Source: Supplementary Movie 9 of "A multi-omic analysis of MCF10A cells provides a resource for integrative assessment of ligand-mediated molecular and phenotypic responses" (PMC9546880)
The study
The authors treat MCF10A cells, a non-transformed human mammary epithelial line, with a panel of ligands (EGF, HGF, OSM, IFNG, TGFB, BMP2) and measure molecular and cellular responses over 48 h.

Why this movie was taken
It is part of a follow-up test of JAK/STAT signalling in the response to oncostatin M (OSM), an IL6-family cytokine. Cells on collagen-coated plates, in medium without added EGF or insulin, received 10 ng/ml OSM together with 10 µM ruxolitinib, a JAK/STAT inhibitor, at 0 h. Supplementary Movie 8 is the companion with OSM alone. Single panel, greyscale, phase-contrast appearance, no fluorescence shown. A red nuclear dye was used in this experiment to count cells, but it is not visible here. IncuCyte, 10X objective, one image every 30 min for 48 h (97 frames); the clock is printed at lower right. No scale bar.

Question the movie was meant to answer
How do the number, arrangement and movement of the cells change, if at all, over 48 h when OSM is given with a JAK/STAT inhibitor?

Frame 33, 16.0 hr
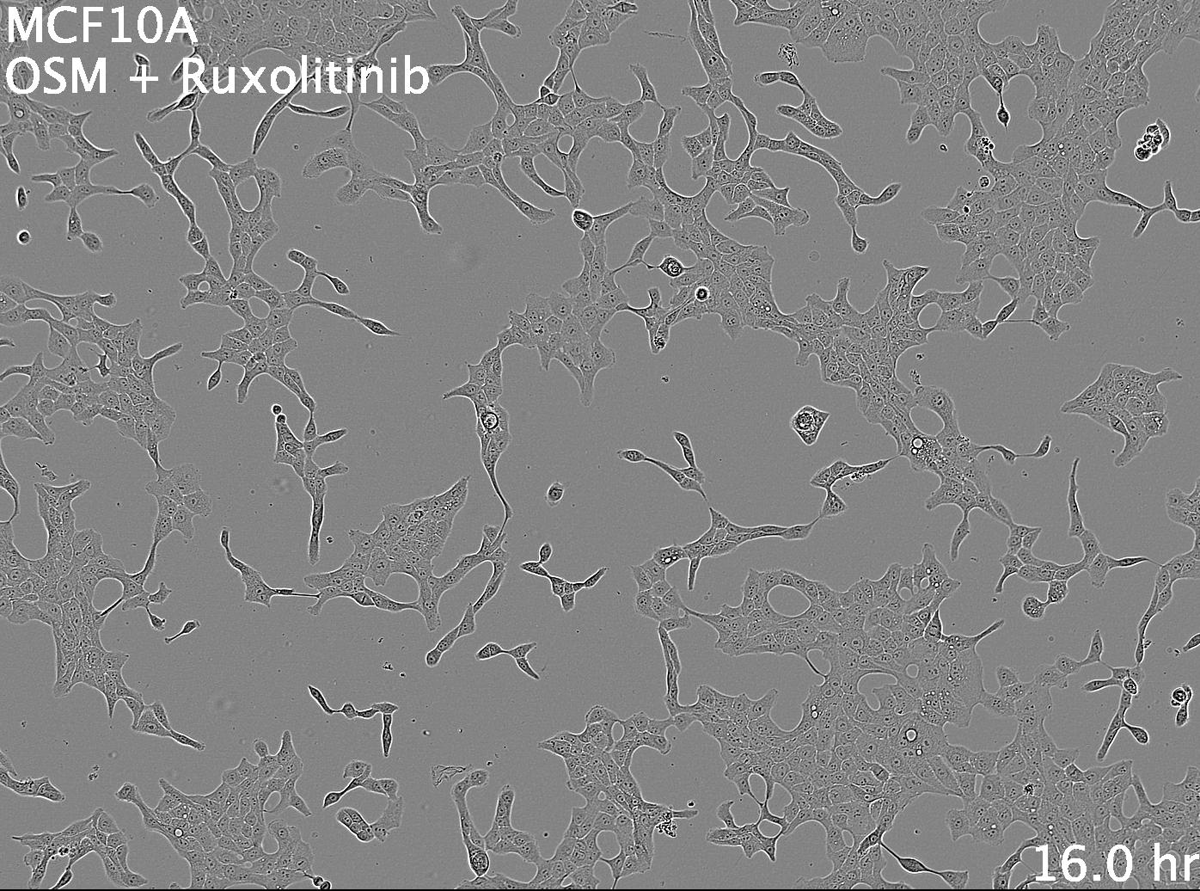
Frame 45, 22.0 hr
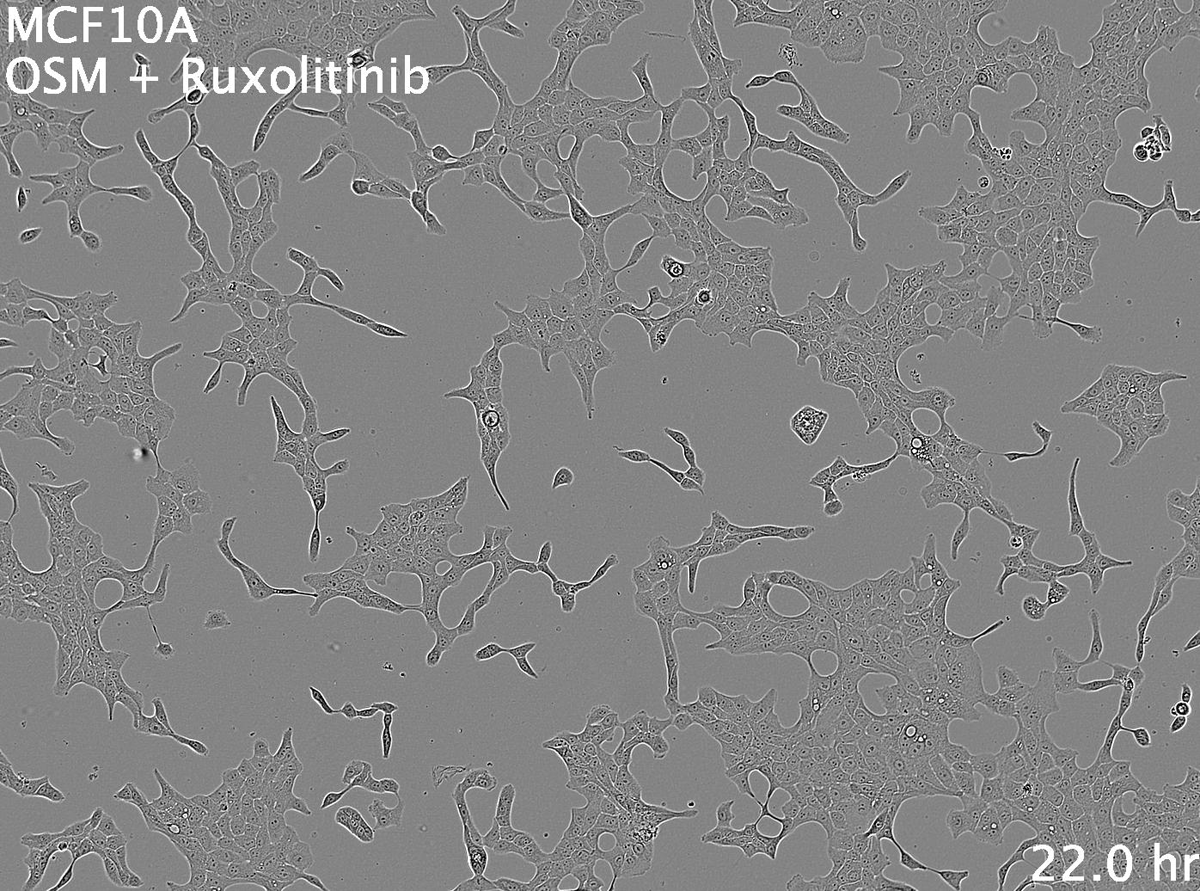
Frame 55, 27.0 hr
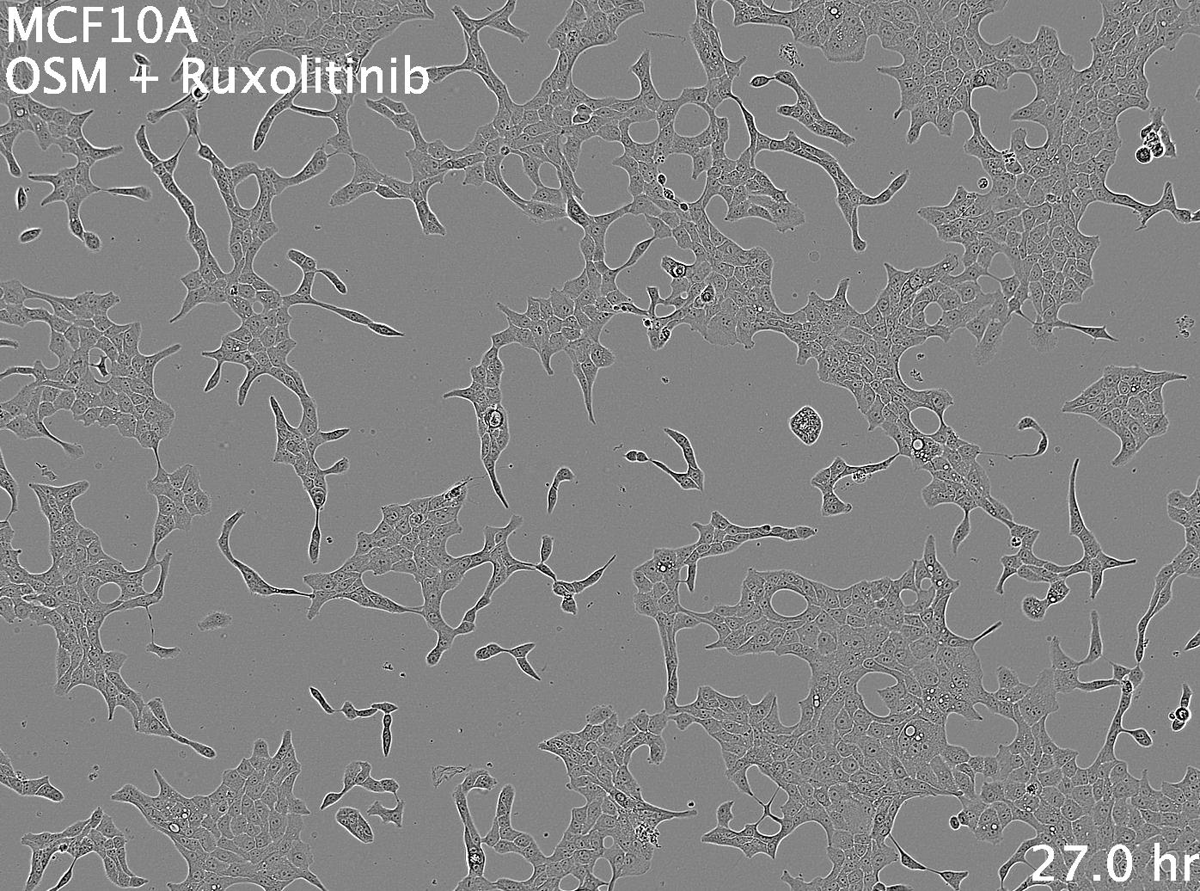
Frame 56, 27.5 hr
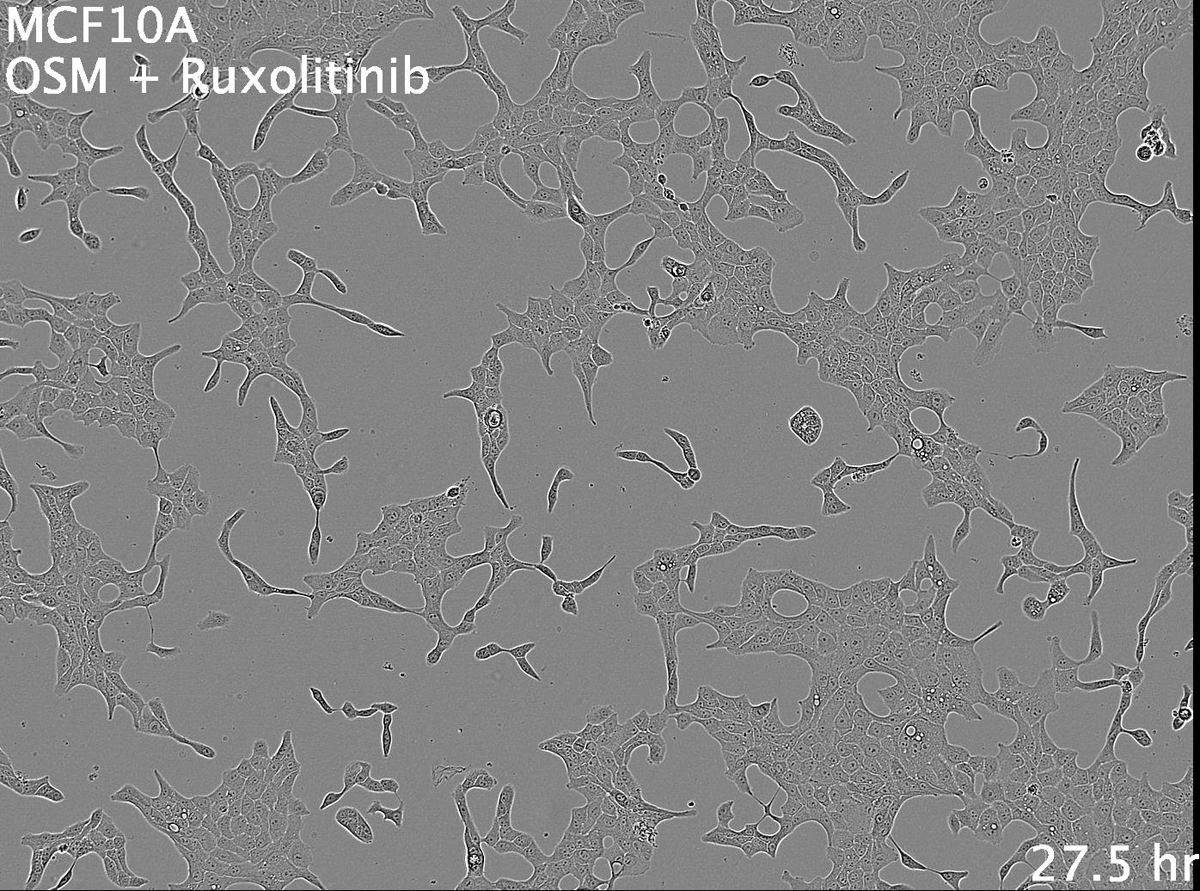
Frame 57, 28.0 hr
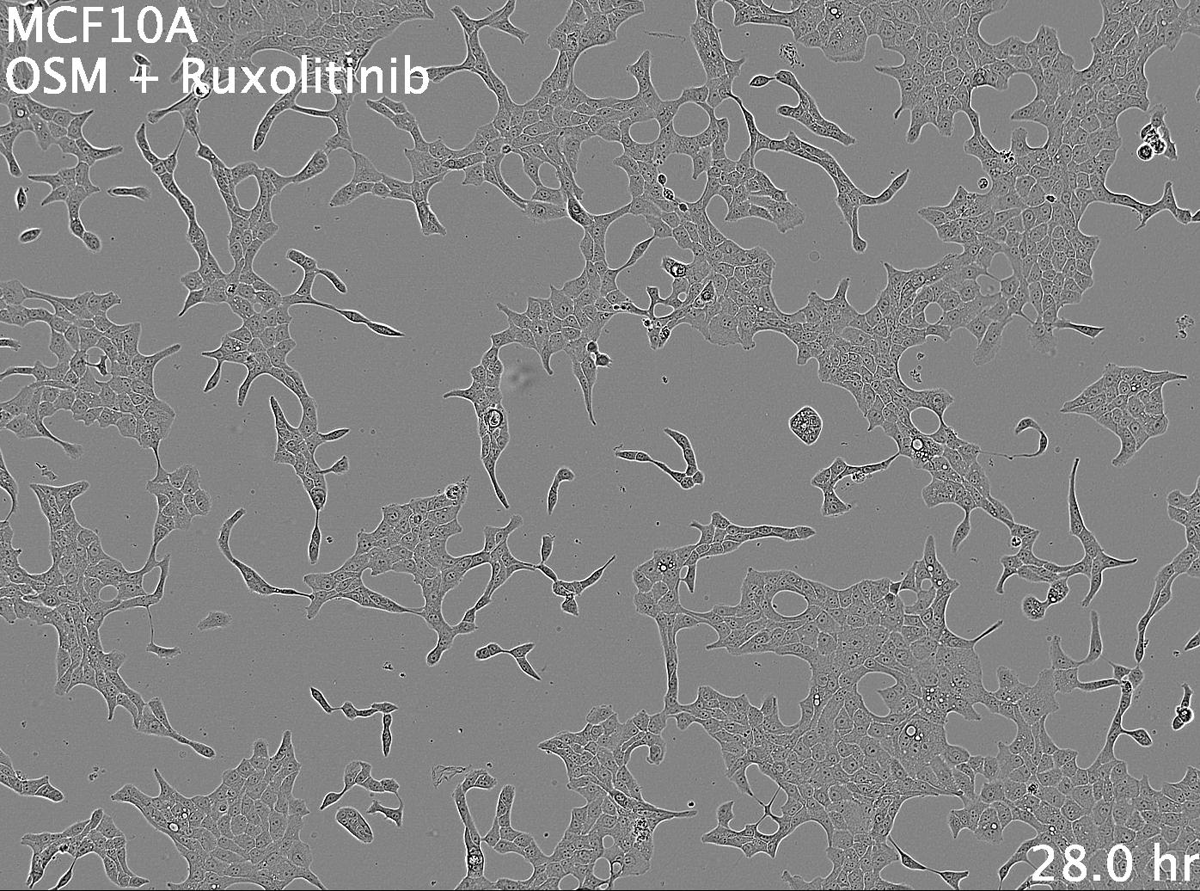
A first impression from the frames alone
The thread joining two sister cells is bowed into a wide loop for many hours, so it is probably not a simple tense tether. Seen: two cells traced to a mitosis near 11 h stay linked by a fine thread. From about 26 h it is curved, and from about 31 h it holds a stable open loop to 48 h, with a second fine strand to the colony. Established: a free thread under tension is straight. Inference: the thread must be stuck to the collagen along its length or be stiff and under little tension. This weakens my 'stretched junction' reading. It could be a microtubule-rich bridge from failed abscission, or an adhered membrane track left along the path the cells took. A link lasting about 37 h would be unusually long for an abscission bridge.

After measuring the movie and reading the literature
Sister cell re-walks its sibling's anchored trail
In one pair of daughter cells, one crawled off along a curved route leaving a thin trail that behaved as if stuck to the dish, and the other daughter's body then moved out and back twice along part of that same line.

First, what is missing. This is one pair of cells, seen once, without labels. Attachment, composition, cytoplasmic continuity and guidance were not tested and cannot be from this movie.

The cell between the diagonal colony strand and the right-hand island divides at about 11 h, and its daughters can be followed to 48 h. The first reader's loop is there: a thread 2.9 times longer than the straight distance between the two bodies, in a movie that drifts by at most one pixel.

The kymograph along the loop shows how it arises. The upper daughter walks right, turns up at about 16 h, then left, and the thread is what lies behind it: its body centres in 35 of 37 frames (24-60) are a median 1.7 px from where the thread sits at frames 79-97. The thread then barely moves: five windows hold their lateral position with SD 0.2-0.7 px over 17 h, although three shift by 1.5-1.9 px from start to end. The lower daughter extends a thick process along the early thread (frames 35-38), then its body moves round the corner and back, from arc position 38.5 to 72 to 32.5 px, and later out to 48 px and back, within 2.2 px of the line. A free thread under tension should straighten. One thread at lower left stays nearly straight as its cells move, and in the BMP2+EGF movie a kinked thread is lost and its cell pulls straight when the far end lets go.

The reader's inference that the thread is stuck to the collagen is therefore the best reading, though anchoring at a few points would look similar to attachment along its whole length. A single abscission bridge lasting 37 h is less likely, because the early fine thread is overlaid by a thick process. The trail also beads, with an apparent gap, at 30.5-34 h, but this is weak evidence: the connectivity score also falls to background on neighbouring thread that is visible by eye.

The paper's text, Fig. 7 and Supplementary Information, as searched, report only reduced growth and migration and plot cell number. The components are known: epithelial cells oscillate on long-lived footprints (PMC8257581), and fibroblasts lay integrin-anchored tracks that cancer cells follow (PMC10431708). Left as new is a daughter moving along its sister's curved trail on an unpatterned surface. I found no full repeat in 5 other movies, sampled by eye. It is a modest new case of a known kind.

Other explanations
1. Failed-abscission microtubule bridge as the whole explanation (about 7%). For: true sisters, first fine thread at their cleavage site. Against: thick process over that stretch at frames 35-38, and the curve follows the upper cell's route. The apparent gap at 31-34 h is only weak evidence, since the score also fails on nearby visible thread. A midbody remnant within the trail cannot be excluded.
2. Stiff or slack suspended thread (about 6%). For: shifts of up to 1.9 px. Against: shape and bead hold while a cell body passes along it.
3. Tunnelling nanotube (about 3%). Usually described as suspended and shortest-distance (abstract). Continuity untestable here.
4. The lower cell's own long process, its body sliding inside its own shape (about 9%, overlaps the best explanation). For: a dark process reaches toward the corner before the body moves (frames 38-50). Against as sole cause: the part beyond the corner is paid out by the upper cell.
5. Scratch or fibre on the dish: rejected; the line is empty before the upper cell passes.

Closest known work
Nearest, opened: PMC8257581 (passages): isolated MDCK and Caco2 cells, and some RPE1, leave long-lived footprints and oscillate within ground already visited on printed lines, with effects also in 2D. Same: epithelial cells re-walk visited ground. Differs: printed lines, the cell's own or earlier cells' footprint, no sister pair, no visible curved trail in the passages read.
Opened: PMC10431708 (passages): fibroblasts leave beta5-integrin-anchored membranous tracks, tightly apposed to glass, stable for days, sometimes pearled; cancer cells adhere to and follow them. Same: anchored, beaded trail and another cell on it. Differs: fibroblasts and MDA-MB-231, branched networks.
Abstract only: PMC7614879, PMC5455910, PMC11473597, PMC7617726.
Left as new: only the setting, one MCF10A daughter moving along its sister's curved trail on an unpatterned collagen surface.

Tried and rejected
Drift as the source of fixed shape (<=1 px). First background strip overlapped cell bodies; discarded, redone. Fixed-line contrast could not decide continuity; the connectivity score that replaced it also fails on nearby thread visible by eye, so a true break is not established. Scratch on the dish. A ruxolitinib effect is not claimed: one pair, and a pinned-looking thread also occurs in BMP2+EGF.

